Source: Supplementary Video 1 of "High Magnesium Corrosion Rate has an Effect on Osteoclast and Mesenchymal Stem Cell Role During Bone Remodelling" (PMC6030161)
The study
The authors corrode pure magnesium discs in culture medium for 72 h, then test how the soluble products (Mg ions) and insoluble products (granules) affect human bone marrow mesenchymal stem cells (hMSCs) and osteoclast-lineage cells in vitro.

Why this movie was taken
It gives a live view of hMSCs in medium that still contains corrosion granules. Cells were seeded in a 6-well plate, left 24 h in growth medium to attach, then switched to non-filtered conditioned medium diluted 1:2 (Mg50, about 9.9 mM Mg; control about 1 mM). Single panel, greyscale transmitted light, no fluorescent marker described. A Cell IQ system (37 °C, 5% CO2) took an image every 10 min for 48 h; the file repeats each image about three times. No clock or scale bar is visible in the frames checked. A companion movie shows undiluted medium (Mg100).

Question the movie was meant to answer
How do hMSCs look, move and arrange themselves over time in medium containing corrosion granules, and does the distribution of the granules change?

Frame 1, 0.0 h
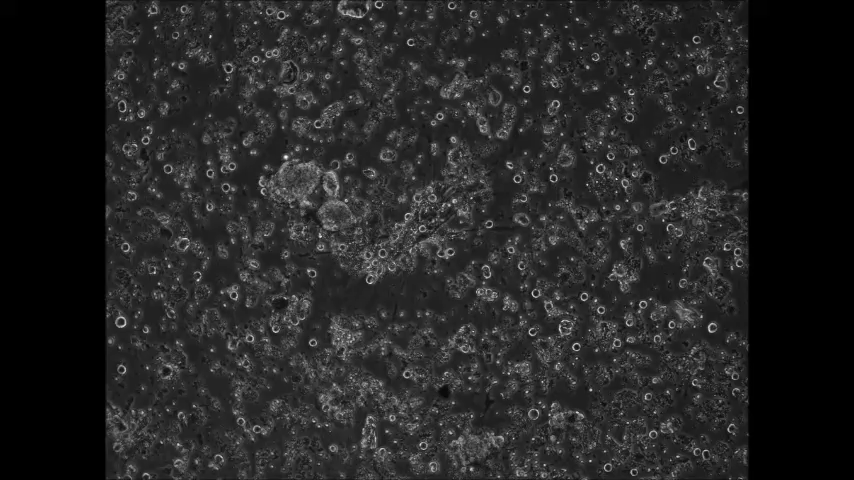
Human bone marrow mesenchymal stem cells, the adherent precursors of bone-forming cells, share this dish with the debris of corroding magnesium. Normally such cells grip the protein-coated plastic through integrins, spread into thin spindles, and crawl by pushing out actin-rich lamellae and pulling in their rear. Corrosion in medium releases Mg²⁺, which cells take up through channels such as TRPM7, and leaves insoluble solids, typically hydroxide mixed with carbonates, calcium phosphates and adsorbed protein. Because this medium is unfiltered, the cells meet both raised Mg²⁺, about tenfold over control, and the granules. The movie tests whether they stay attached and motile, and whether they move or gather the granules.

At the start, granules cover much of the substrate as a patchy, settled layer, with larger compact clumps beside a denser granular band. The cells are mostly hidden: thin, dark, straight streaks running along that band and out from it are probably the processes of flat, attached cells, and the band may be debris resting on them. The many small bright-rimmed rings could be rounded cells or spherical precipitates; their shape alone cannot decide. A single frame shows neither movement nor viability, so this uneven granule distribution is the baseline, probably set by settling.

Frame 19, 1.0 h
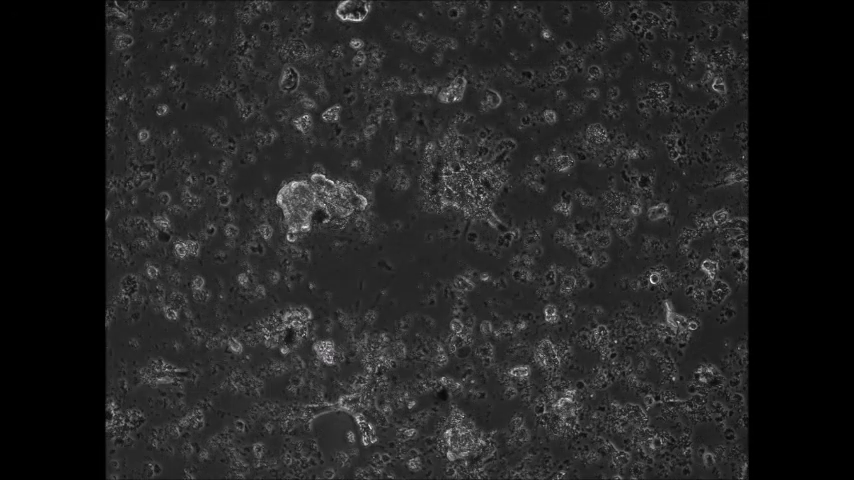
Attached cells are probably pulling the granules into heaps with actomyosin force, passed through their processes to debris stuck on their surfaces. The granular band lifts away from the clear area beside it, then between 0.2 and 0.3 h parts from the compact clumps and draws into the neighbouring patch, widening the bare substrate. So fast a step suggests a stretched cell or debris-laden sheet losing an attachment and recoiling. Debris elsewhere largely holds its place, which argues against bulk flow, though a local slide of loose sediment remains possible.

The separate clumps then close up more slowly into one body, probably drawn together by cells within or beneath them. By 0.8 h a taut, concave edge borders a small clearing near the bottom, as contractile cells form between anchor points, and by 1.0 h a stout process-like extension leaves the patch. The bright rings thin out from about 0.3 h, and in the granule field around and beyond the patch some 90% are gone by 1.0 h. A small fixed body nearby keeps its contrast, so a focus change alone is a poor explanation; settling, dissolution or capture of free precipitates all remain possible.

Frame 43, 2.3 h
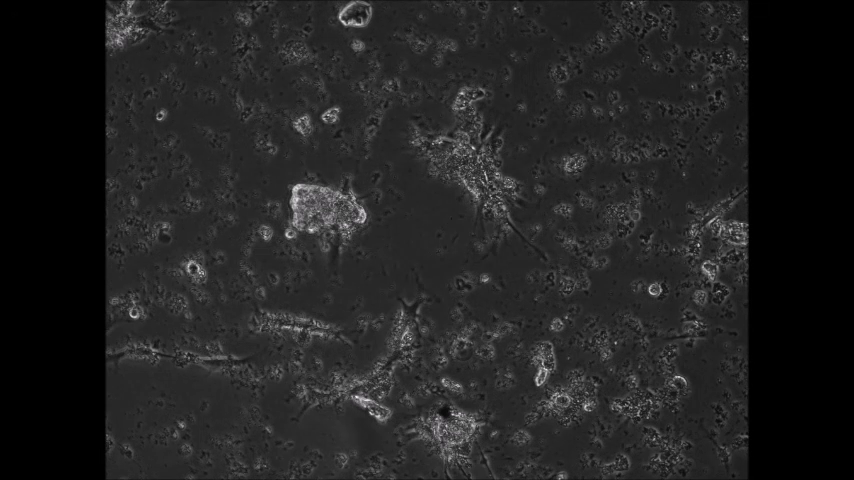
Living, contractile cells are now showing themselves under the debris, which strengthens the idea that they gather the granules. The loose heap below the compact clump stretches between 1.2 and 1.7 h into a granule-coated spindle, then extends a thin process from one end. A neighbouring cell lengthens into a long, straight spindle beside a growing bare area. The cells probably bind granules on their surfaces and carry them inward by retrograde actin flow and contraction; these images cannot tell surface binding from uptake.

Gathering is mostly gradual. One small clump travels to the branched, debris-laden structure nearby and loses its separate outline by 2.3 h, while the large central patch narrows and joins the clump above it. That patch and the lowest heap bristle with processes, and dark extensions emerge from the compact clump, so cells probably lie within all three. Bare substrate grows from about 16% of the field at 1.0 h to 32% at 2.3 h, a steady clearing to which capture, settling and dissolution of loose granules could all contribute.

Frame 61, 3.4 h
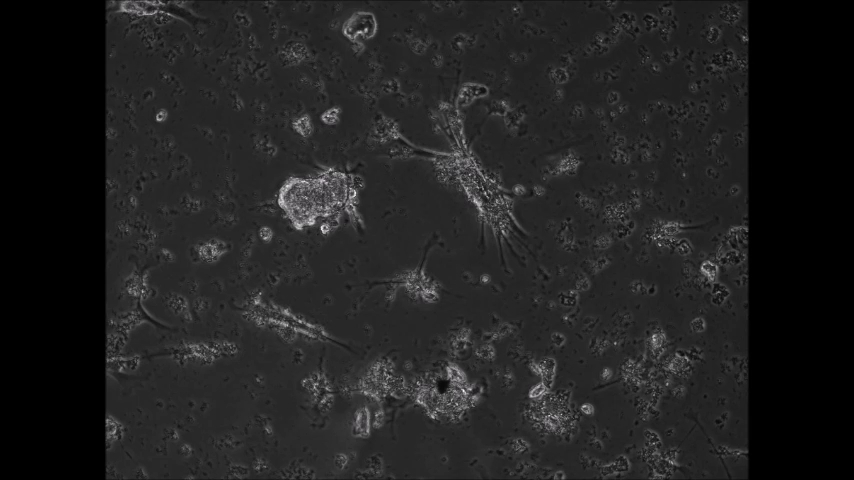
The granule-coated cells are now separating, crawling and dragging debris with them, so gathering works through individual motile cells as well as shrinking heaps. By 2.5–2.6 h the branched structure has parted: its forked end becomes a separate, granule-laden body in the clearing, while the rest recoils toward the lowest heap by 2.7 h and compacts. The detached piece keeps long processes, and by 3.4 h it has redirected one, so it is probably an intact cell that let go of a neighbour rather than a torn fragment. Thin strands still link the compacting remainder to small heaps on either side, and an elongated body beside it swings round, as expected if attached cells pull on it.

The central patch narrows into parallel streaks, fans out processes at one end and straightens a side arm tipped with granules. Actomyosin bundles probably align along this tension, though several aligned cells would look similar. The nearby compact clump becomes rounder while its surrounding processes rearrange, suggesting continued contraction and re-anchoring.

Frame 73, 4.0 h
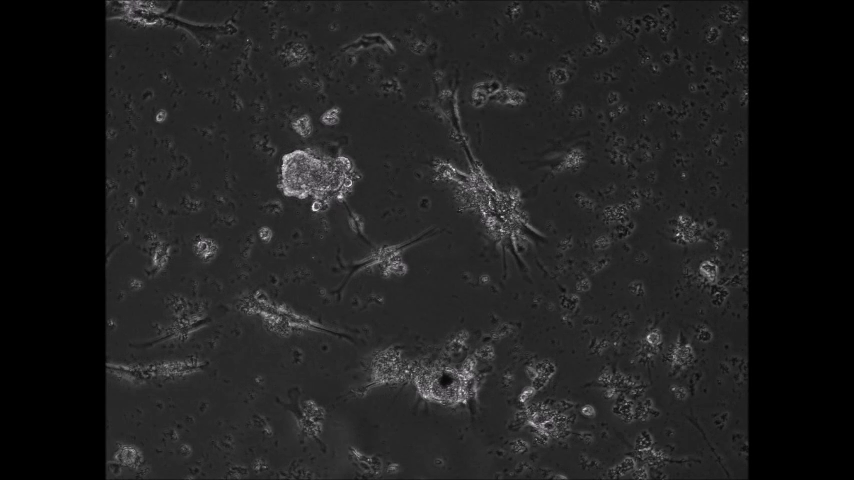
Individual cells are repolarizing under their granule loads. The detached cell in the clearing swings its two processes into one straight line by 3.7 h, then forks one end by 4.0 h, probably as new lamellae compete for adhesion. Most of its granules ride along beside the cell body, but a small tuft drops off by 3.7 h and stays behind, so carriage is incomplete.

The central patch pulls in its granule-tipped side arm, mostly between 3.7 and 3.9 h. This abrupt step fits release of the distal adhesion followed by actomyosin recoil, and it directly shows a process delivering granules to the heap. A slender body with a swelling emerges between the compact clump and the clearing cell while the clump shifts away, probably a cell being stretched or crawling out.

Beside the lowest heap, a small granule-laden cell loses its strand and moves off with its own processes. Near the top, a bright-rimmed body loses its lower side and thins to an arc after 3.7 h without sending out a process. A film of precipitate folding or dissolving would fit that as well as a cell flattening, so its nature stays open.

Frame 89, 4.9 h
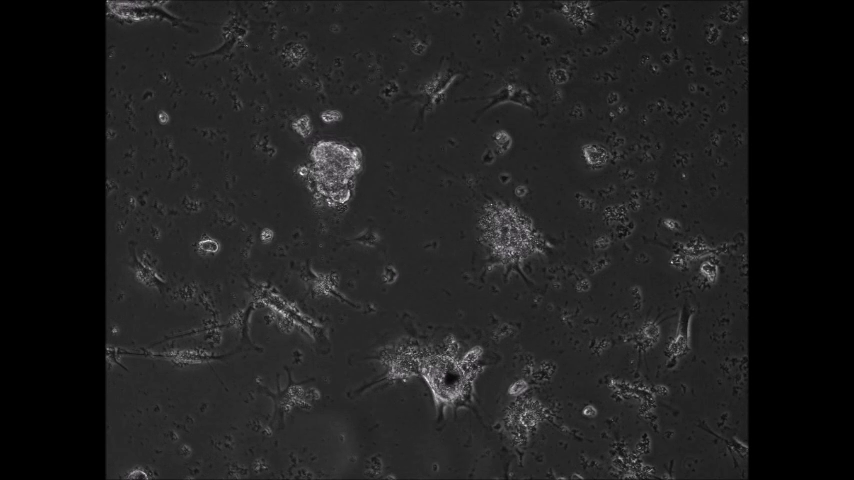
Cells are now letting go of one another and of some granules, so cargo gathering is reversible. The central patch keeps its long upper process until just after 4.5 h, parts from a granule-bearing cell at the far end by 4.7 h, then draws the remainder in by 4.9 h. Without that one-sided pull, the patch broadens into a fan anchored by short processes, as expected if tension had kept it narrow.

The slender cell leaves the compact clump and meets the clearing cell by 4.2 h; a slender, granule-poor body lies free there by 4.7 h, probably the same cell. The clearing cell retracts its long process, sheds a granule cluster by 4.4 h, crawls toward the neighbouring spindle and repolarizes. The shed cluster stays put, which argues against bulk flow. The clump turns as one cohesive body, perhaps pivoting on its remaining attachments. The bright arc near the top shrinks to a sliver by 4.4 h and is gone by 4.6 h, which fits precipitate better than a spreading cell.

Near the right-hand granule field, one elongated cell rounds up abruptly after 4.7 h; detachment, division or stress could explain this.

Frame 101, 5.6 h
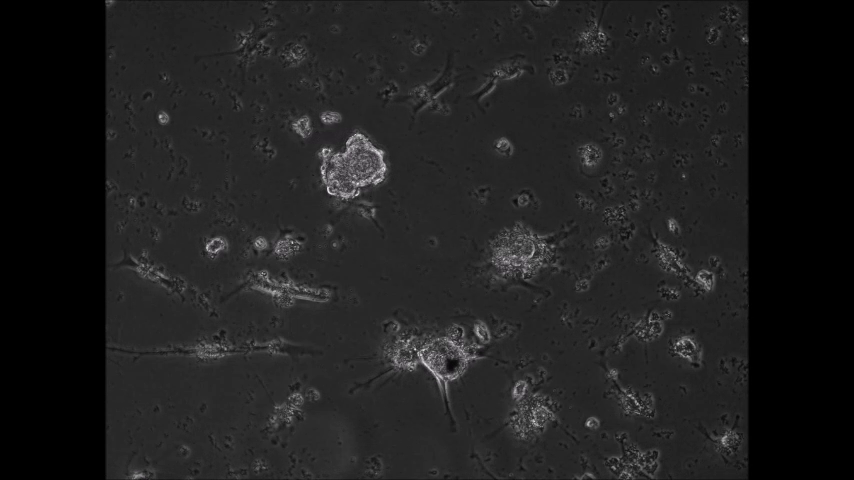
Cells are recapturing granules that others dropped, so cargo now passes between them. The cluster shed earlier in the clearing stays put until 5.3 h, then jumps to the upper edge of the lowest heap by 5.4 h and stays there. Most neighbouring loose granules hold their places, so a fine process too thin to see probably hooked the cluster and retracted.

Contacts also re-form: the slender cell stretches into a spindle, shortens, then reaches the compact clump and spreads beneath its edge by 5.6 h. The clump keeps turning and shifting as one body, probably because traction on its anchors is uneven.

Retraction is quick, as expected once rear adhesions release. The former clearing cell pulls in its long process by 5.0 h and compacts, while the lowest heap replaces several short lower processes with a longer one. The central patch becomes rounder. On the right, an elongated cell rounds up by 5.0 h and is still round at 5.6 h, with no daughters visible, so mitosis, detachment and stress all remain possible.

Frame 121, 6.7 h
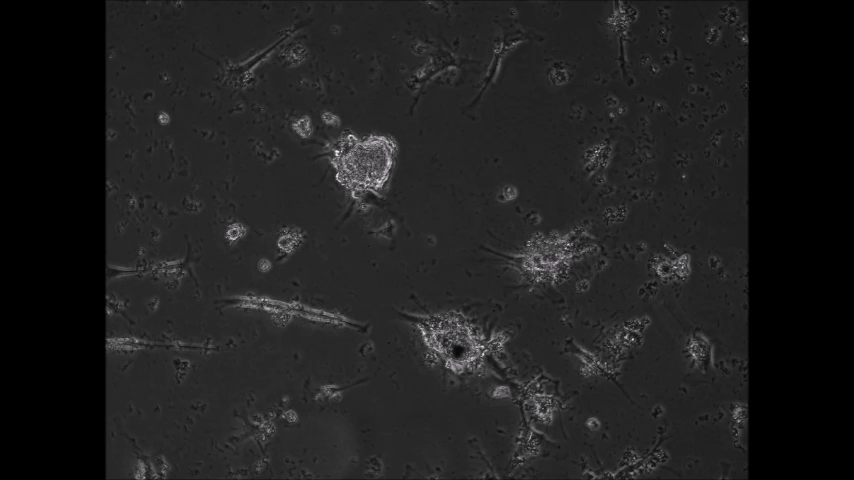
Cells are rounding up and spreading again, so rounding here need not mean death or lasting detachment. The slender cell beneath the compact clump probably rounds by 5.8 h, drops away, and re-extends into a spindle by 6.3–6.5 h before shortening near the clump. In the right-hand granule field, a rounded cell regains a flattened, process-bearing shape with no paired daughters evident; if it is the one noted earlier, division becomes less likely.

The lowest heap pulls in its long lower process by 5.8 h, sends a stout extension to the neighbouring granule-laden cells by 6.3 h, then collapses from two lobes into one between 6.5 and 6.7 h. Opposing anchors probably hold it stretched until some release and contraction wins.

The long left-hand spindle was probably two cells end to end: a granule-bearing body parts from it by 6.0 h, grows its own processes by 6.5 h and moves off. The compact clump rounds, then sprouts new processes by 6.7 h, supporting live cells within.

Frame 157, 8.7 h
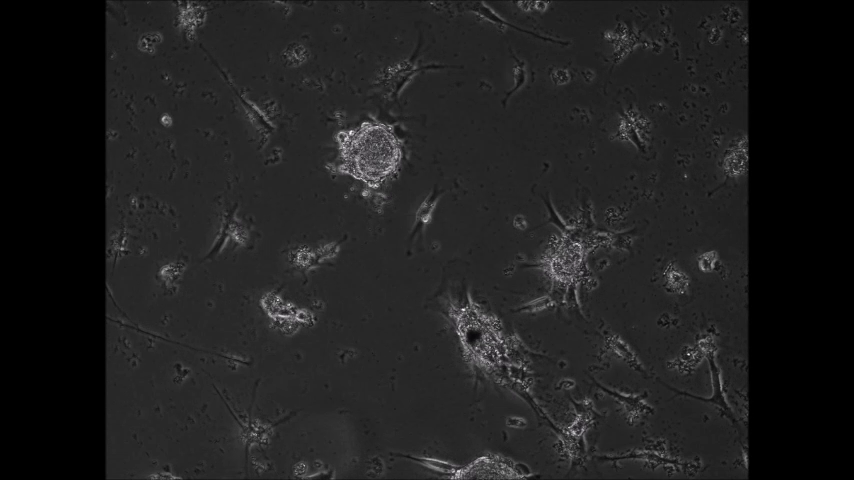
Traction and contraction are now remodelling the heaps in opposite ways. The long left-hand spindle shortens gradually until 8.1 h, then faster, ending as a compact, granule-laden body by 8.7 h, probably because its end adhesions release. Meanwhile the lowest heap is drawn out by 7.7 h toward the neighbouring granule-laden cells, and a taut strand still joins them at 8.7 h. The central patch compacts its granules but spreads stout processes around them, so cargo gathers inward while the margin stays adhesive.

The compact clump absorbs a small neighbouring granule body by about 8.1 h and rounds further, somewhat like an MSC spheroid. It also seems to lose cells: as its lower processes disappear, a granule-poor cell appears beneath by 7.7 h, reaches back toward it, then becomes a free spindle by 8.7 h. Its origin in the clump is probable, not seen directly.

A large aggregate with a long process enters at the lower edge by 8.4 h, so heaps themselves can move, probably hauled by attached cells.

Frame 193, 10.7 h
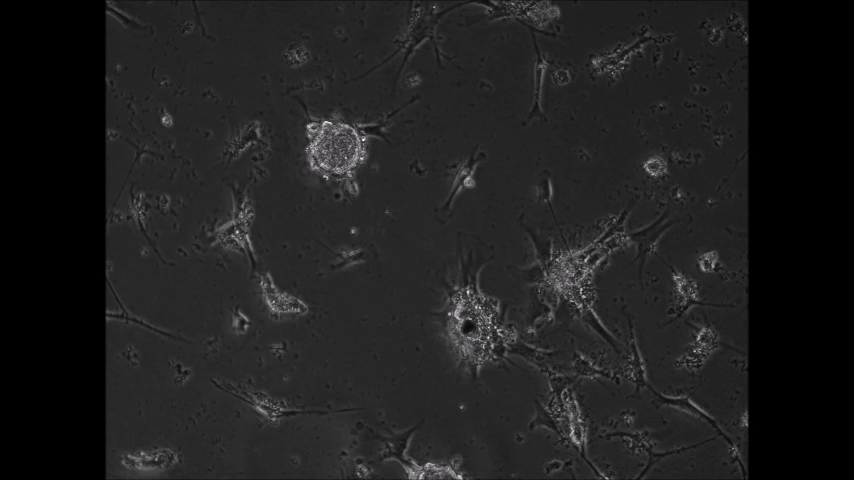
Cells are leaving the heaps and linking up, so the heaps behave as contractile cell groups with exchangeable members. One upper process of the central patch swells at its tip by 10.1 h and stands off as a granule-poor body by 10.4 h, still tethered by a thin strand at 10.7 h. It is probably a cell crawling out, clearer evidence than the earlier departure from the compact clump. The patch meanwhile stretches toward a neighbouring cell, while the lowest heap rounds up and spreads short processes around its margin.

Left of these, a granule-laden body parts from a granule-poor remnant by 9.1 h, rounds by 9.4 h, and is drawn against its spindle-shaped neighbour by 10.4 h. That neighbour's stout process then meets the compact granule body below, which stretches into a wedge toward it, probably under shared tension.

The compact clump drifts toward these cells yet puts processes out on its upper side. Near the right-hand granules, one cell rounds abruptly by 9.4 h and stays round; mitosis, detachment and stress remain possible.

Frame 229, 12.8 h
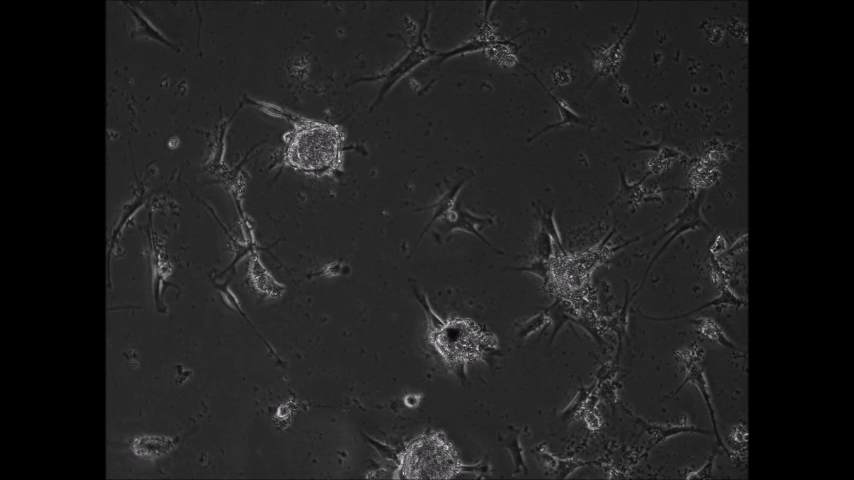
Cells keep switching between rounding and respreading while the heaps compact, so contraction and adhesion remain dynamic. A granule-poor spindle extends from the central patch into the clearing by 12.1 h, stays tethered by a thin strand at 12.4 h, then lies beside the free cell there. It may be the cell that began leaving earlier, since that body drew back toward the patch by 11.4 h. The free cell itself retracts abruptly by 11.4 h and respreads with several processes.

The lowest heap loses its bridge to neighbouring cells by 11.1 h and rounds up. Its many processes become concentrated on one side as it shifts that way, probably under one-sided traction. The compact clump drifts toward the left-hand cells, almost all of it before 12.4 h, and only afterwards shows a stout extension on that side, at 12.8 h; finer processes there, not the extension, probably did the pulling.

Below the left-hand chain, a cell rounds by 11.4 h, then becomes a long spindle. The cell that rounded near the right-hand granules probably flattens after 11.1 h, against death, though neighbouring bodies leave division open. The lower-left spindle collapses only after 12.4 h, probably by adhesion release.

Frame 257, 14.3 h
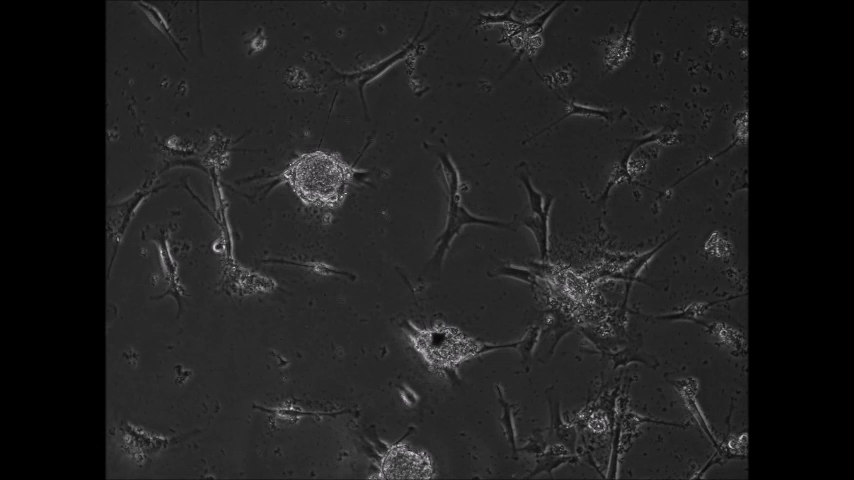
The heaps are trading cells, and their positions follow the traction those cells exert. The compact clump's stout extension narrows to a thin stalk with a swelling at its far end by 13.1 h. By 13.3 h that end stands free, and it rounds up and drifts further off, so the extension was probably a departing cell. The clump then shifts the opposite way, mostly after 13.4 h, as expected after losing that pull, and sprouts processes on both flanks.

The central patch gains a member instead: a neighbouring cell straightens by 13.5 h, then moves to its margin by 14.0 h. The lowest heap loses its upper process and extends another, from 13.8 h, to a cell beside the patch, so its main anchorage has switched sides.

Between the left heaps, the branched chain straightens into a taut column as side processes disappear, and a compact granule-laden cell lengthens into a bipolar spindle. Above the lowest aggregate, a rounded cell elongates to contact its neighbour at 13.4–13.8 h, then lets go, so it is probably alive despite rounding.

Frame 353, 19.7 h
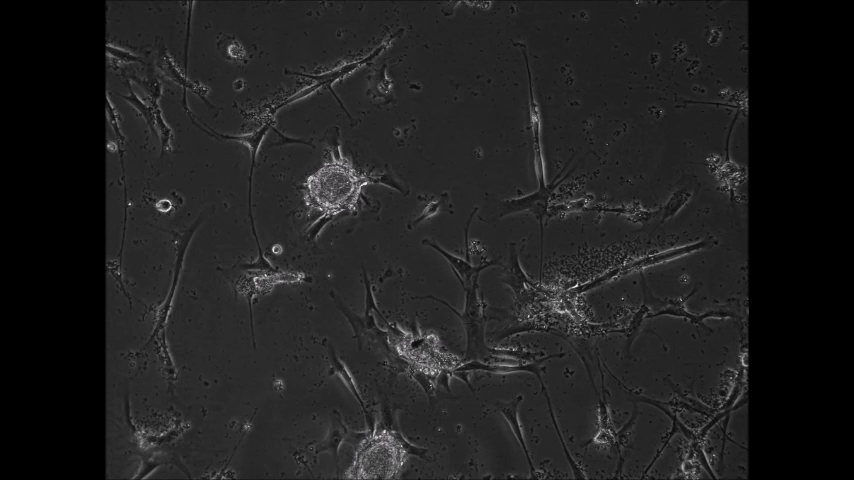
The cells are reorganizing from separate heaps into a loose network, with granule gathering now partly reversing. On the left, the taut column comes apart by 15.2 h, and its cells realign as long, overlapping spindles by 17.0–17.9 h. One branched cell then moves toward the upper spindle while a process stretches down to the granule body below, probably because its far adhesion holds as the cell body advances.

The lowest heap loses its anchorage to the cell beside the central patch by 15.2 h, then gains new contacts as the clearing cell crawls down between the two. The patch extends a long, straight arm, and by 19.7 h granules lie scattered around a smaller dense core. Cells pulling outward probably spread the cargo.

The compact clump stays cohesive while its processes retract and regrow, so its contacts turn over without breaking it up. A small ring-shaped body leaves its edge after 17.0 h and stays round; it could be a detached or dying cell.

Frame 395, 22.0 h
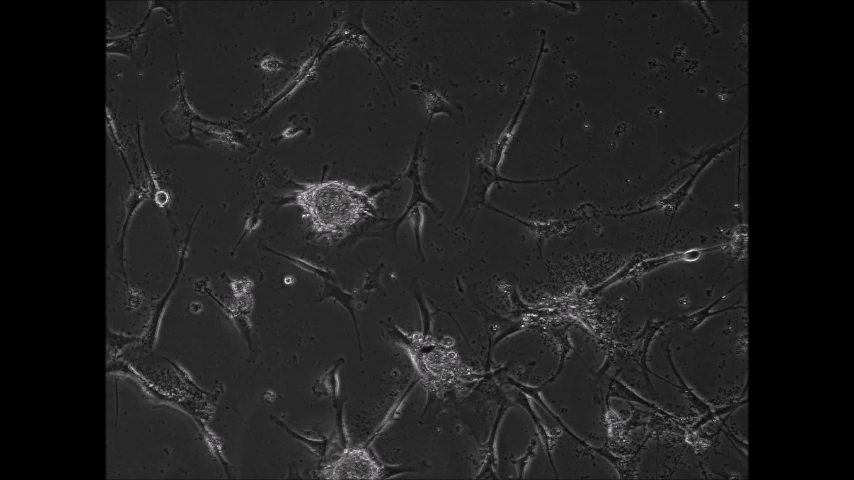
Cells keep leaving the compact clump, now in clearer view, while contacts around it form and fail within an hour. Its lower process develops a broad, forked tip by 20.5 h, loses its link to the clump by about 21.3 h and crawls off as a granule-poor spindle. An upper process reaches a rounded cell at 20.5–20.9 h; that cell looks two-lobed at 21.0 h and has flattened by 21.2 h, so it may have divided. The process then shortens, and a small body stands free there by 21.7 h, probably a second departure. The clump widens between processes on opposite flanks, as balanced traction would produce.

The long left-hand process disappears by 20.5 h, leaving a spindle near its lower end. Either the cell body slid down it or the foot was a second cell, so my earlier trailing-adhesion reading is less secure.

The lower-left granule mass stretches into a taut sheet with a concave edge, and the central core becomes streaked, both probably under tension from multiple anchors. On that core's long arm a cell rounds up at 21.8–22.0 h while its ends stay attached, as cells do on entering mitosis. The small ring near the clump stays round, unlike cells that respread, so loss of viability gains weight.

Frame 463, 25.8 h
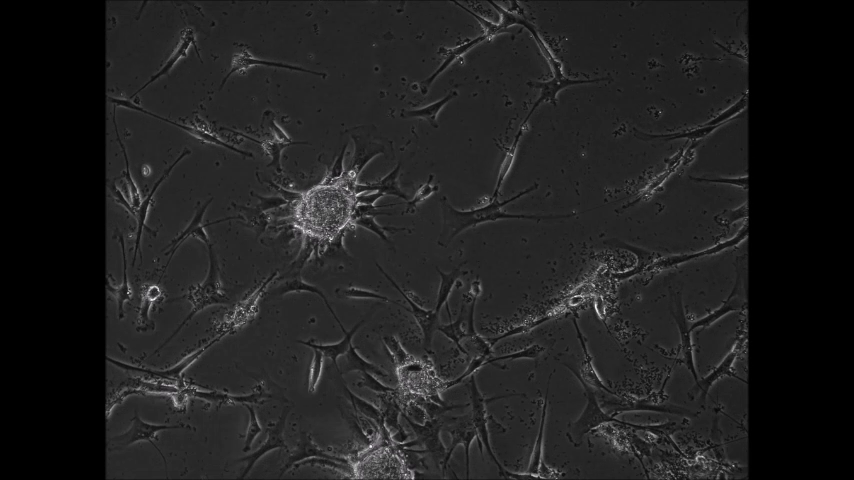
The stem cells are now dividing, while the heaps become contractile hubs joined by stretched cells. The cell that rounded on the central patch's arm becomes a touching pair by 22.4 h; the two daughters flatten within about 20 min and draw apart along the arm by 23.2 h. Near the top another cell rounds by 24.5 h, splits by 24.8 h and leaves two parallel spindles by 25.1 h. Chromosomes are not labelled, but rounding, splitting and respreading of both halves is the sequence of mitosis and cytokinesis.

The compact clump keeps a round, cohesive core but replaces its two-sided pull with processes all around, sprouting mainly from 23.3 h. Outer cells are probably crawling outward while cell–cell adhesion holds the centre, balancing traction. The central patch draws its scattered granules into a narrow band, taut by 24.6 h, so gathering outpaces the earlier scattering.

On the left, the compact granule body pushes out a lower foot by 23.3–23.9 h, reaches the lower-left mass by about 24.6–25.2 h and stretches into a long, granule-carrying spindle. The small ring near the clump loses its bright rim by 23.3 h, never spreads and disappears by 24.6 h, fitting cell death or lift-off.

